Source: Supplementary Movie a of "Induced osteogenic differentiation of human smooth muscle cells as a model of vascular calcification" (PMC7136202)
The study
The authors culture primary smooth muscle cells from one commercial healthy coronary artery source and from diseased arteries of patients, in different media, and compare their markers, contractility, proliferation and response to osteogenic stimulation.

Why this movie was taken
It belongs to the contraction assay. Cells in their own expansion medium were stimulated with 10 µM carbachol and filmed for 15 min at 37 °C and 5% CO2. Movies a–f cover the six donors; by order, this should be donor ID1 (healthy coronary artery, VascuLife medium), though the caption does not name the donor. Single panel, greyscale transmitted light, 5× or 10× objective, no fluorescent marker. The printed clock runs from 0 to about 14 min 4 s; the file has about 18 distinct images, so many frames are repeats. The exact moment of carbachol addition relative to the first frame is not stated. Scale bar 250 µm.

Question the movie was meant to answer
Does the area or shape of individual cells change during carbachol stimulation, and if so, how, when and in which cells?

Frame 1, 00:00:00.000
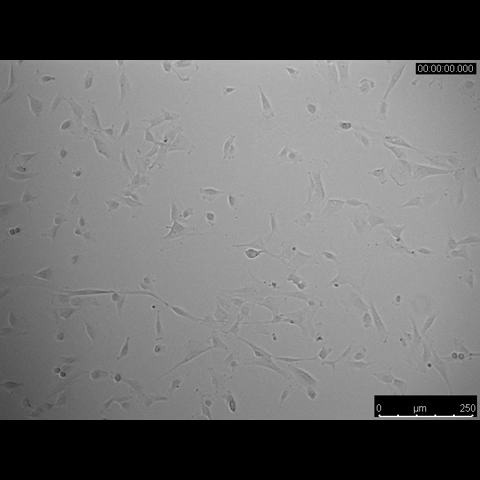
These arterial smooth muscle cells sit sparsely on the dish, mostly spread and anchored, each free to shorten or retract its edges with little hindrance from neighbours. In the artery wall, such cells set vessel tone. In culture, growth-promoting medium generally shifts them from a contractile toward a proliferative, synthetic state with fewer contractile proteins.

Carbachol tests what contractility remains. Where muscarinic receptors are present, the M3 type acts through Gq and IP3 to release stored calcium; calmodulin then activates myosin light-chain kinase, and myosin pulls on actin, while RhoA signalling can sustain the tension. Adhesions resist that pull, so a cell may build tension without losing area. Cultured smooth muscle often loses muscarinic receptors, so a weak response would not by itself prove weak myosin machinery.

The population is mixed: slender spindles, polygonal cells with thin, barely visible lamellae, and a few chains touching through long processes. Some cells already have compact, high-contrast bodies, including one with a long tail in the central cluster; they could be poorly spread, retracting, entering division or dying. Small, dark paired bodies may be dividing or dead cells. Because the time of carbachol addition is unknown, this frame is a reference, not a guaranteed unstimulated baseline.

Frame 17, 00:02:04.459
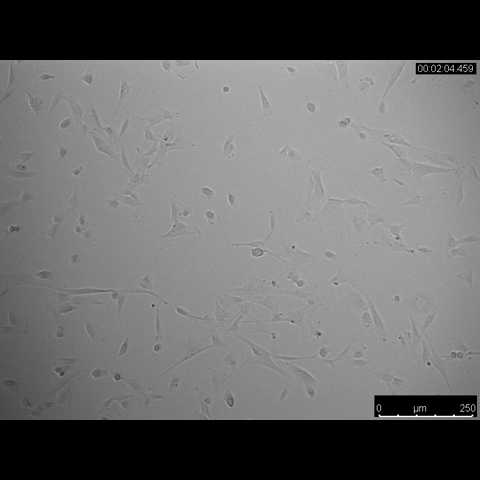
A minority of cells pull in their edges within about two minutes, while most stay spread, so the response belongs to individual cells rather than the whole sheet. Most conspicuously, the round tailed cell near the centre rounds further and slides about 20 µm toward its right-hand neighbours, along the line of its tail, as if the tail were winding it in. Left of centre, an elongated cell loses the process reaching its neighbour and becomes a compact oval within the first minute. Near the upper-right cluster, one cell rounds up and a thin polygonal one collapses to a sliver over the same time. Others follow in the second minute: a small isolated cell near the top becomes a dark ball, a spread cell at upper left gains a jagged outline, and the thin bridge in the long chain parts, leaving its spindle drawn back.

Such speed fits actomyosin tension overcoming weak adhesions, probably faster than ordinary crawling. Jagged margins suggest that some attachment points hold while the edge between them retracts. Carbachol could trigger this, but fluid disturbance or spontaneous detachment could too. The unchanged cells may lack receptors, or may be tensing against firm adhesions.

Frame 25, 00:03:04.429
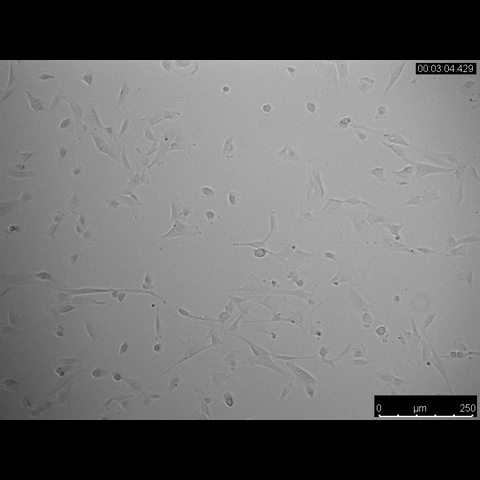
More cells give way during the third minute, and retraction now takes in well-stretched spindles, so an elongated shape does not guarantee a firm hold. The lone spindle near the top and another at lower right each collapse from roughly 70–100 µm long to a ball 20–30 µm across within a minute. Each ball sits toward one end of the old outline, as if the opposite tip let go and recoiled. Their crisp rims suggest thicker cells, so the lost area is probably volume redistributed upward.

Other cells contract only partly: the thin polygonal cell beside the large upper-right spindle gathers into a dense body against it, one hanging from the long chain at left pulls its tapered tail up against its neighbour, a polygonal cell in the central cluster bunches up, and one at upper right separates from the spindle above it but keeps a small, still-attached skirt.

Most cells hold their outlines. This staggered timing probably reflects differences in tension and adhesion between cells, though delayed carbachol responses and progressive detachment remain hard to separate.

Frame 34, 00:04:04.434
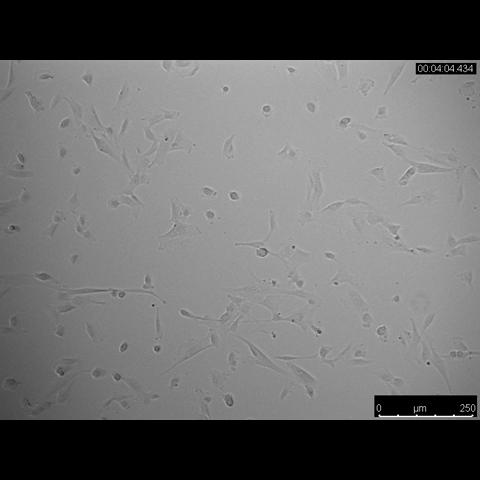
Contraction keeps recruiting new cells in the fourth minute, and it now takes two forms: narrowing between held ends, and near-complete rounding. In the short chain right of centre, a broad, wedge-shaped cell draws in its sides and becomes a slim spindle at almost unchanged length. Its tip adhesions evidently held while the thin lamella between them retracted, so area falls without shortening. The large spindle below the central cluster also looks slimmer, and its contact with the thin process to its right appears to part.

Where attachments yield more fully, the body compacts. The polygonal cell against the upper-right spindle loses its skirt and becomes a thick, crisp-edged rod, a small central cell rounds into a ball, and one at the left edge tightens to an oval. Both forms probably reflect similar actomyosin tension meeting different adhesion patterns.

Balls formed earlier have not respread, so these are not brief twitches. Most cells still keep their outlines, and without an untreated control carbachol's contribution remains uncertain.

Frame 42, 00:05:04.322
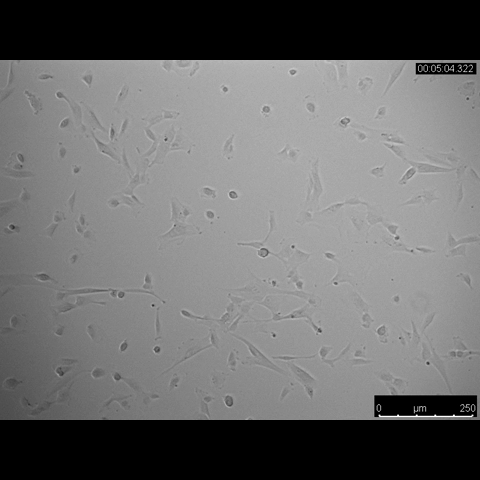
Contraction continues into the fifth minute, now mostly as thin lamellae collapsing around bodies that stay anchored. The paired elongated cells near the centre lose their broad, fan-like upper end, which gathers into a pointed tip, and the broad lower-right part of the central cluster narrows to a strand. Small triangular cells at left and far right slim down. Actomyosin tension is probably clearing weakly held margins first, leaving strong adhesions as points.

Fuller recoil still recruits cells: one at upper left bunches into a dense knob still trailing a tail, and a tapered one at the top becomes a compact oval.

A few compact cells, including the oval at upper centre and the dark one heading the upper-right chain, sit inside faint, ragged skirts. They have had such skirts since the first frame, so these are probably thin lamellae that stay attached around a thick body, ruffling or blebbing at the edge, rather than new spreading. The clear balls have not respread, and most cells hold their outlines.

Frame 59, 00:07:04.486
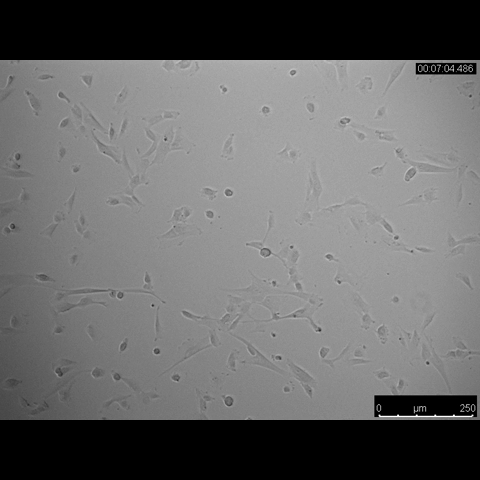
Contraction is still recruiting cells five to seven minutes in, and some of the most stretched ones now fail abruptly. The thin spindle beside the large one below the central cluster keeps its length through the sixth minute, then recoils from roughly 120 µm to a small ball near its former left tip within the next. A spindle in the upper-right cluster had already snapped back into a ragged knob. Delayed collapse from an almost unchanged outline suggests that tension builds until one tip adhesion fails.

Elsewhere, a polygonal cell in the central cluster draws into an oval, followed by the pointed upper part of the paired cells left of it. A wedge in the short chain narrows to a spindle, while the upper-left knob parts from its tail. One clear ball shifts about 10 µm, so its remaining attachment is probably weak.

A rounded cell at lower right flattens and gains a scalloped margin, perhaps respreading or blebbing. Most cells still hold their outlines; carbachol and spontaneous detachment remain unseparated.

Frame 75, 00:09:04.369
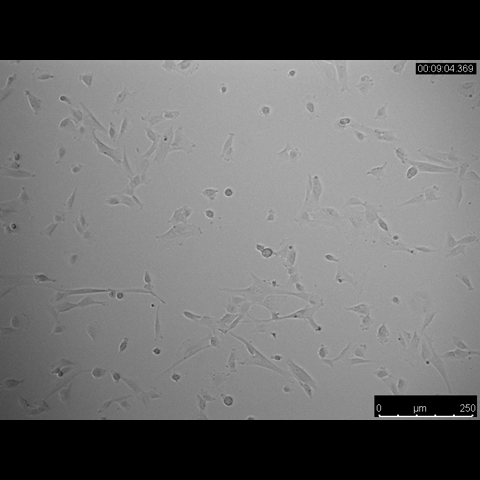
Contraction keeps recruiting stretched cells seven to nine minutes in, and linked cells now let go of each other almost together. Around the round tailed cell near the centre, the slender cell above recoils within the eighth minute from roughly 90 µm to a stub near its far end, while the cell beside it shrinks to a knob against the round body. Losing one attachment may have shifted load onto the others, though simultaneous independent contraction would look similar. In the same minute, right of the central cluster, the faint, broad upper member of a stacked pair pulls in its upper sheet and becomes a compact wedge. A thin, beaded strand, probably a retraction fibre, is left running up from it.

In the short chain, a spindle parts from its neighbour and shortens, then broadens by nine minutes with a faint veil around it, suggesting early respreading or a thin underlying cell. In the ninth minute, one of the paired elongated cells pulls its pointed tip into a rounded end while its partner stays slender, and the long spindle at the top edge collapses toward its upper end.

Two touching round bodies at far lower right do the opposite: they lose their crisp rims and become flat and angular. They are therefore living and re-adhering, probably daughters of a recent division, which in other cultures respread within minutes of separating (PMC7614879). Most other balls remain compact, and most spread cells hold.

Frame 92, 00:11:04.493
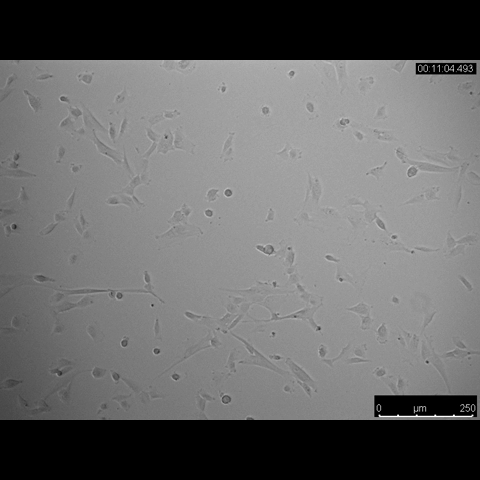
Contraction is still reaching new cells nine to eleven minutes in, but shape change across the field is clearly slower than at its height around four to seven minutes. In the tenth minute, a spindle overlapping the right end of the central cluster recoils into a small, compact body near its former right end. In the eleventh, a small tapered cell at lower left becomes a crisp ball, and the spindle hanging below the long chain recoils from roughly 85 to 50 µm. A spread polygonal cell in the upper-left cluster draws in its lower edge. The broad cell atop the central cluster pulls its pointed apex down toward the body but keeps its long left tip. Late failure of cells this well spread fits slowly accumulating tension or weakening adhesion.

The recently rounded end of the central pair looks fainter and flatter, probably partial respreading. The compact cell heading the upper-right chain only reshapes the ragged skirt it already had, which suggests ruffling or blebbing at an attached edge. Older clear balls stay round, and most cells hold through this interval; without a control, carbachol's share remains open.

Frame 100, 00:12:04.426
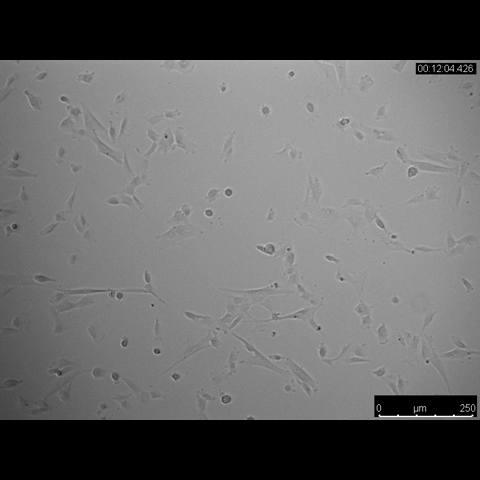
Contraction is still recruiting spread cells in the twelfth minute, mostly by collapse of thin margins rather than complete rounding. The largest change is in the broad cell atop the central cluster: its irregular upper margin gathers into a dense, slender band that still reaches from the old left tip to the debris stuck on its right side. The ends evidently hold while actomyosin clears the weaker edge between them. A faint sheet remains beneath the band, either the cell's unretracted part or an overlapped neighbour. Right of the cluster, the upper member of the stacked pair loses its remaining side arm and bunches into a ragged body. The thin strand above it was bared when the cell first recoiled and has not changed much.

At upper left, a winged cell gathers into a small oval, and a faint polygonal cell becomes more compact and higher in contrast, opening a gap from its left-hand neighbour. The lone spindle near the right edge shortens modestly.

A ragged cell near the top right keeps reshaping its margin, as it has since the start, so this is probably ruffling or blebbing rather than recovery. The older clear balls stay compact, and most cells hold through this minute.

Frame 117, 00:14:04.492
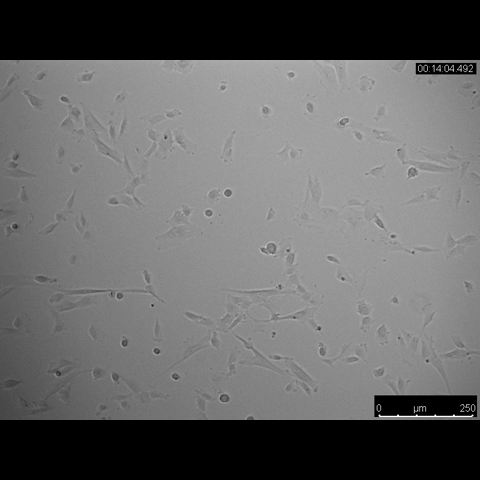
Contraction is tailing off: the fourteenth minute is among the quietest of the movie, with less than about half the shape change of the peak minutes, although single cells still give way. In the thirteenth minute, a spindle near the lower right draws in from roughly 65 to 40 µm, while its neighbour stays spread. The lone spindle near the right edge shortens a little further. In the fourteenth, the tail left beside the round central cell collapses to a knob.

The large spindle atop the central cluster straightens. Its left tip stays put while its right end, with the attached debris, moves about 10 µm outward, so the cell is stretched rather than shortened. Tension between held or pulled ends probably takes up its curve.

The thin strand above the stacked pair stays faint and patchy while the body beneath keeps its place, so it probably bears little load. Left of centre, the compact oval that rounded first becomes fainter and gains a scalloped margin, probably partial respreading. Several older clear balls stay round.

Overall, individual cells lose area asynchronously and often persistently. By now roughly half no longer match their starting outline, and the rest largely do. Actomyosin contraction fits, but carbachol's causal share stays unproven without a control.

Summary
Arterial smooth muscle cells pull on actin with myosin, and adhesions resist that pull. Area falls when a margin or tip lets go. Carbachol is expected to raise this tension through muscarinic receptors, calcium and RhoA, none of which is visible here.

The cells begin sparse and mostly spread. By about 2 min a minority have retracted edges, and by 3 min stretched spindles have collapsed to balls 20–30 µm across. From 4 to 5 min, other cells narrow between held tips or lose thin lamellae. A long process recoils between 6 and 7 min, and cells around the tailed central cell, and a broad cell right of the central cluster, detach or shorten between 7 and 9 min. New retractions become fewer after that, but still occur at 10 to 14 min. Most rounded cells stay compact, a few partly respread, and many cells keep their outlines. The response is therefore asynchronous and cell-specific, probably reflecting differences in tension, adhesion and receptor level. In cultured human coronary smooth muscle, many cells show no calcium response to carbachol (PMC8446542).

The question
Partly answered. Individual cells do lose area and change shape. Comparing 00:00 with 03:04 shows spindles becoming balls; 03:04 with 07:04 shows narrowing and recoil; 11:04 with 14:04 shows a few late retractions. Responders include spindles, polygonal cells and linked cells, so starting shape alone does not predict response. Each collapse usually takes a minute or less, but onset varies. Shape change across the field roughly doubles after the first 2 min, is highest from about 3 to 7 min, and falls to less than about half of that by the end. By 14:04 roughly half of the traceable cells no longer match their starting outline, the exact share depending on how strict the match is. A few cells regain area.

The movie does not show that carbachol caused this. The rise and fall would fit a stimulus given near the start, and movie b of the same assay shows no such rise, but a disturbance at the start of filming would fit too. The addition time is unknown, and there is no vehicle control here. Partial loss of adhesion alone can switch on myosin-driven rounding in other cells (PMC10165398), so detachment, cooling or fluid disturbance remain possible. Faint lamellae make true cell areas uncertain.

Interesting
1. The round tailed cell near the centre moves roughly 55–60 µm toward its right-hand neighbours between 00:00 and 14:04, about half of it by 04:04, before the two cells on its other side recoil. A tether may be hauling a weakly attached body. The movement is clear, the mechanism only moderately likely. Laser-cutting the tether, or traction-force imaging, would test it.

2. The broad cell left of the central cluster seems to widen, from about 90 to 120 µm by 07:04. Much of this precedes the bunching of its upper neighbour between 6 and 7 min, so release of that contact cannot be the main cause. It may be spreading on its own, or its faint margin may be thickening into view. Confidence is low to moderate. Membrane labelling would help.

3. Two touching round bodies at far lower right flatten and spread together from about 5 min onward, while other cells contract. They are probably daughters of a recent division. The lower-right spindle that rounded by 03:04 is also flatter and ragged at 07:04, while the ball near the top stays round. Some rounding is therefore reversible or mitotic, and some may be detachment or death. Confidence is moderate for respreading, low for the cause of each ball. Calcium, viability and DNA dyes, longer filming, and atropine or a myosin inhibitor would separate these.

